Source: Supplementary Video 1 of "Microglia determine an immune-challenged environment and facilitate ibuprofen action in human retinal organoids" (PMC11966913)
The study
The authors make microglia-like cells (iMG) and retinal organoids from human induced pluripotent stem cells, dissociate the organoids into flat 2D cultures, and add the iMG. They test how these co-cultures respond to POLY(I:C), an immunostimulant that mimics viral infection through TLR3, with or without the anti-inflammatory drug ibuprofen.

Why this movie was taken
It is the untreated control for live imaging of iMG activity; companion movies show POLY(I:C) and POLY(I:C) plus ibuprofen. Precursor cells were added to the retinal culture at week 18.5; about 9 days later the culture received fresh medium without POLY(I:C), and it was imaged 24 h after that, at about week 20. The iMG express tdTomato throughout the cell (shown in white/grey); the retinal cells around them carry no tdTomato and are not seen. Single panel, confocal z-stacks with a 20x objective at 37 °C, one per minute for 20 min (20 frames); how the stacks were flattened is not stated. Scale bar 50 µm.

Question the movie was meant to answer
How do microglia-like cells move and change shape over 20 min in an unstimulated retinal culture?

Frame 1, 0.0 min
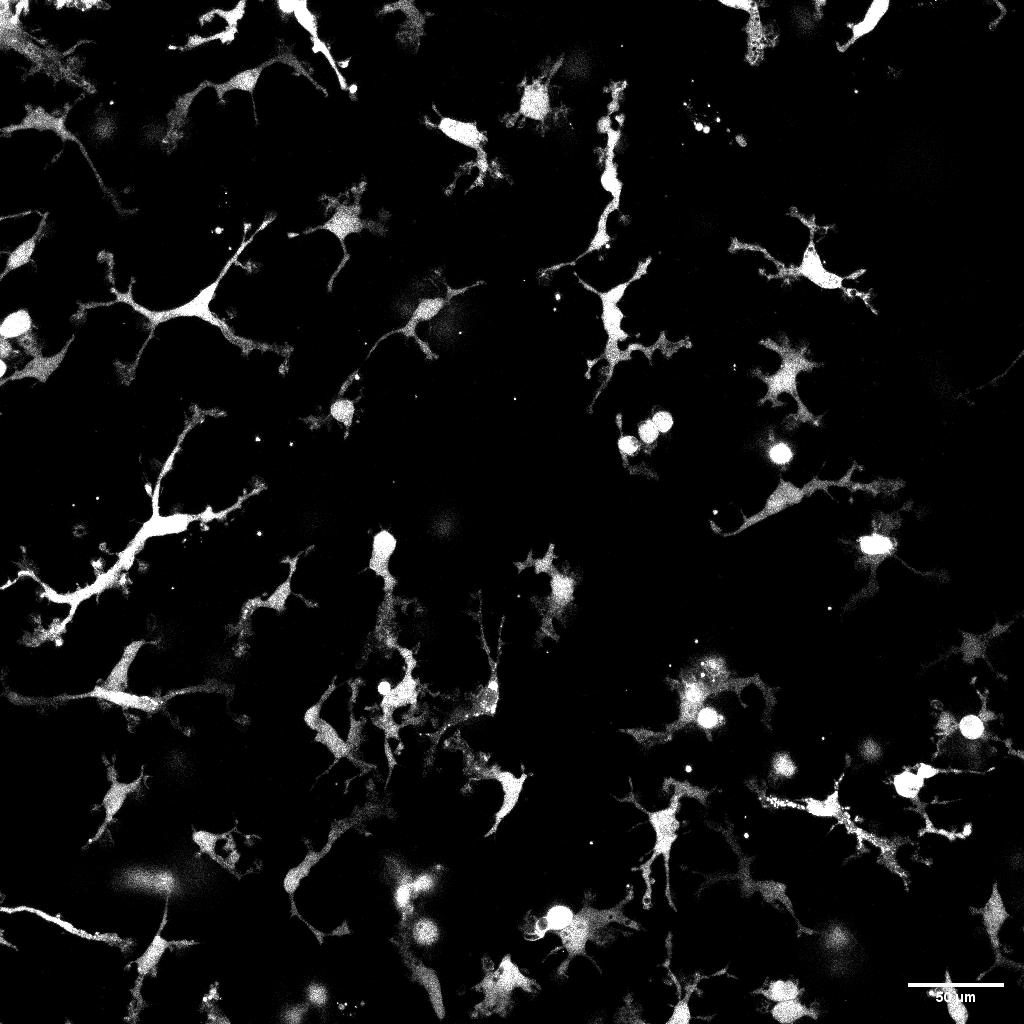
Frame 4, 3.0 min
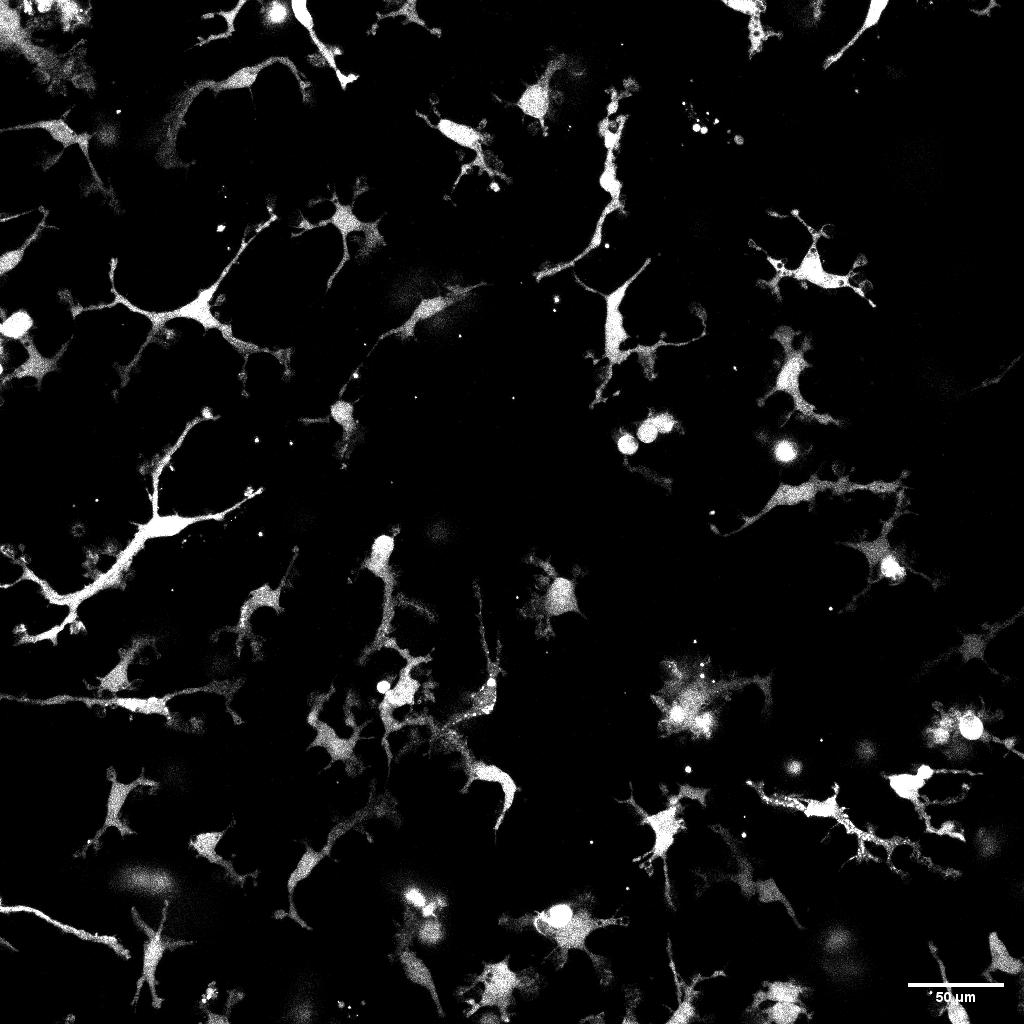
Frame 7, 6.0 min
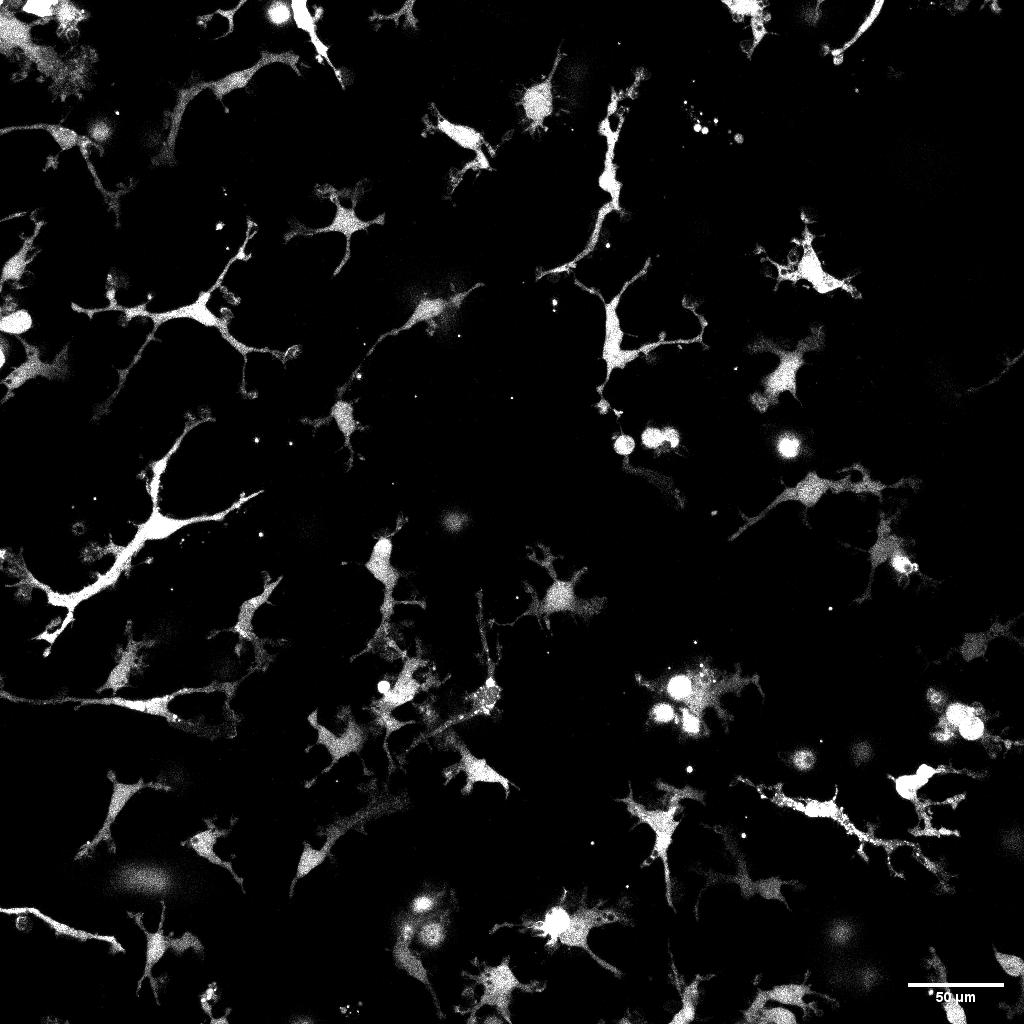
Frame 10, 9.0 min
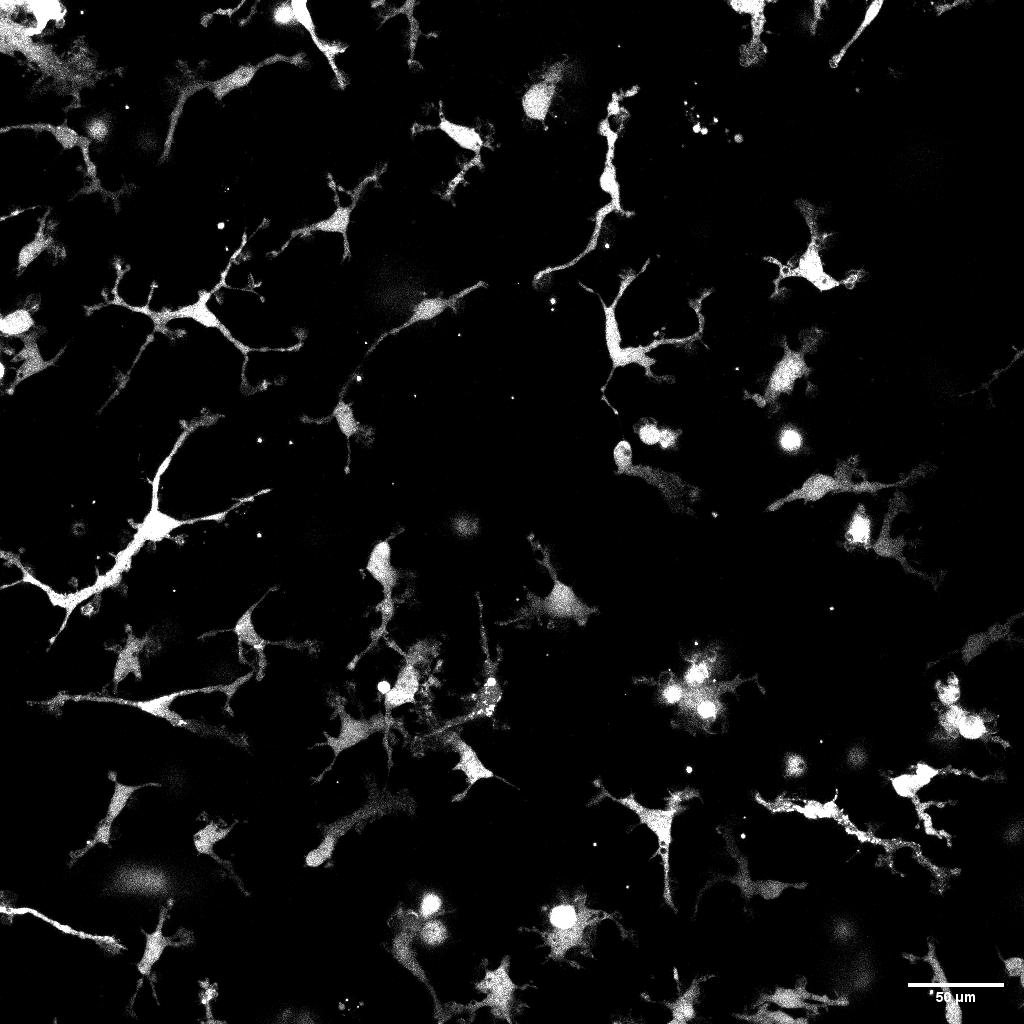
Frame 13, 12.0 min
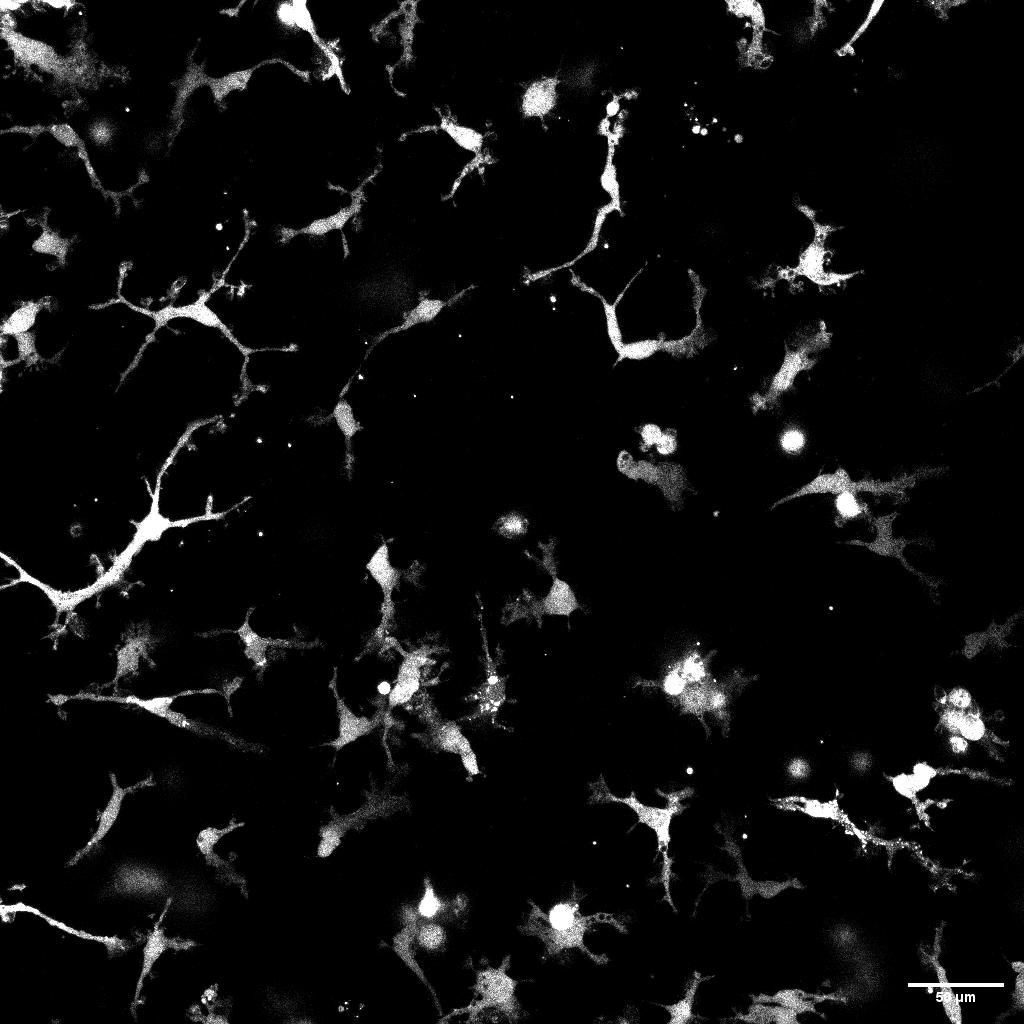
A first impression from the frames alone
Two different iMG visit the same debris speck in turn without removing it. Seen: at 0-5 min the branched cell's curled tail tip lies beside a fixed speck. The tail then withdraws and the speck stays. From about 14 min the newly spread cell sends an arm to this spot, and its two arms later nearly enclose the area. Inference: the speck could be an adhesive remnant or a marker of an unlabelled cell that attracts successive arms. A chance revisit is possible.

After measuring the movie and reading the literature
Two microglia pass one speck; likely chance
Two human microglia-like cells came close to the same tiny fluorescent speck about ten minutes apart and left it in place (1 of 86 specks followed in three movies), while specks in general were reached by cells no more often than matched empty spots.

What could not be tested comes first: the movie is flattened, so a shared focal plane, the nature of the speck and any unlabelled cell beside it are unknown.

The core of the sighting is real, as a single event. A speck about 2.3 um wide stays near x 714, y 513 in all 20 frames. In frames 1-5 the curled tail of a branched cell lies 3-6 um from its centre; by frame 7 the tail is more than 11 um away. A second cell, formerly a bright sphere, sends a lower arm that meets the speck in projection at frames 16-17, and its upper arm curls down until labelled cell lies in every direction at frame 20. Overlap tracking agrees that the cells differ. This happened at 1 of 31 specks here, 0 of 31 in POLY(I:C) and 0 of 24 with ibuprofen, though only 9, 4 and 3 of these began with a cell nearby. The speck ends at 0.74 of its starting brightness but is not removed.

Two details weaken 'visit'. The strip between the first tail and the speck is nearly dark and the tail is already backing off. The second cell's ring encloses a gap of about 25 x 21 um centred 6-7 um from the speck, so it may surround something unlabelled.

Do specks draw arms? Against empty positions at equal starting distance, 23 of 69 specks were reached across three movies, with 26.2 expected; in this movie 7 of 25 against 10.2. A doubling of the odds would probably have been found (power 86%), a 1.5-fold rise might not (45%). One of 18 bins was nominally positive (8 of 8 against 5.5, POLY(I:C)) and reversed when run backwards.

Some results lean the other way. Two-cell sequences are rare at empty near-cell positions, 10 of 1350 here, and three of about six sites adjoin this speck. One such event among 9 near specks has roughly a 7% chance before allowing for picking it afterwards. Complete rings after a return are rarer still. The speck also shifted 2 um and back, more than 18 of 20 specks, but opposite to the tail's horizontal motion; this is unexplained.

The paper uses the movies only for a surveillance index; its engulfment and debris data are fixed images. Repeated contacts by restless retinal microglia are known. I conclude: one event is seen, its cause is untested, and chance during ordinary surveillance is likeliest.

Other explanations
1. Speck attracts arms (about 5%). For: 1 speck with two cells in turn, then a ring. Against: 23 of 69 specks reached vs 26.2 expected; doubled odds unlikely; dark gap at cell 1. Weak pull or a special single speck not excluded.
2. Second cell wraps an unlabelled retinal cell or clump and the speck only sits near its edge (about 14%). For: rounded void about 25 x 21 um off-centre from the speck; iMG engulf unlabelled BRN3+ cells (Fig. 2g,h) and surround fragments (Suppl. Fig. 5). Against: void is larger than one 7 um nucleus as set in the authors' spot counts; nothing in the void is labelled, so untested.
3. Speck and arms in different z-planes (can coexist with chance). Untestable in the flattened movie.
4. Failed phagocytosis of the speck (about 1%). For: overlap at frame 17, speck stays. Against: no closed cup on the speck; only about 3-4 min of follow-up.

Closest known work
Nearest: PMC3026789 (opened): retinal microglia processes make repeated contacts with nearby cells. Same: restless, repeated passage. Differs: mouse explants, territories of neighbours do not overlap, no debris. Left as new: one anecdote of two human iMG near one remnant, with no evidence of attraction.
PMC5783715 (opened): separates continual surveillance from targeted envelopment; same frame-subtraction index idea. Differs: mouse brain, no specks.
PMC9592609 (opened): microglia take up microglial debris in vitro but hardly in vivo. Differs: killed microglia, 24-72 h assays, no arm visits.
PMC11524473 (abstract only): zebrafish microglia engulf microglial debris.
PMC11473597 (abstract only): migrasomes left on retraction fibres; a possible, untested identity of the speck.

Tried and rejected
Speck pulled by the first tail: the 2 um shift is real, but horizontal directions are opposite and the gap is dark.
First distance run counted background as cell; discarded and redone.
Drift alone: other specks wander 2-4 px in the movie, but 18 of 20 shifted less in this time window, so the shift is left unexplained.
My first draft cited about 20 leave-and-return places; that count did not require two different cells. With that requirement only about 6 sites remain here, 3 of them beside this speck.
Short-range attraction (4-10 um): main 6 of 9 vs 6.4; backward 10 of 14 vs 10.8.

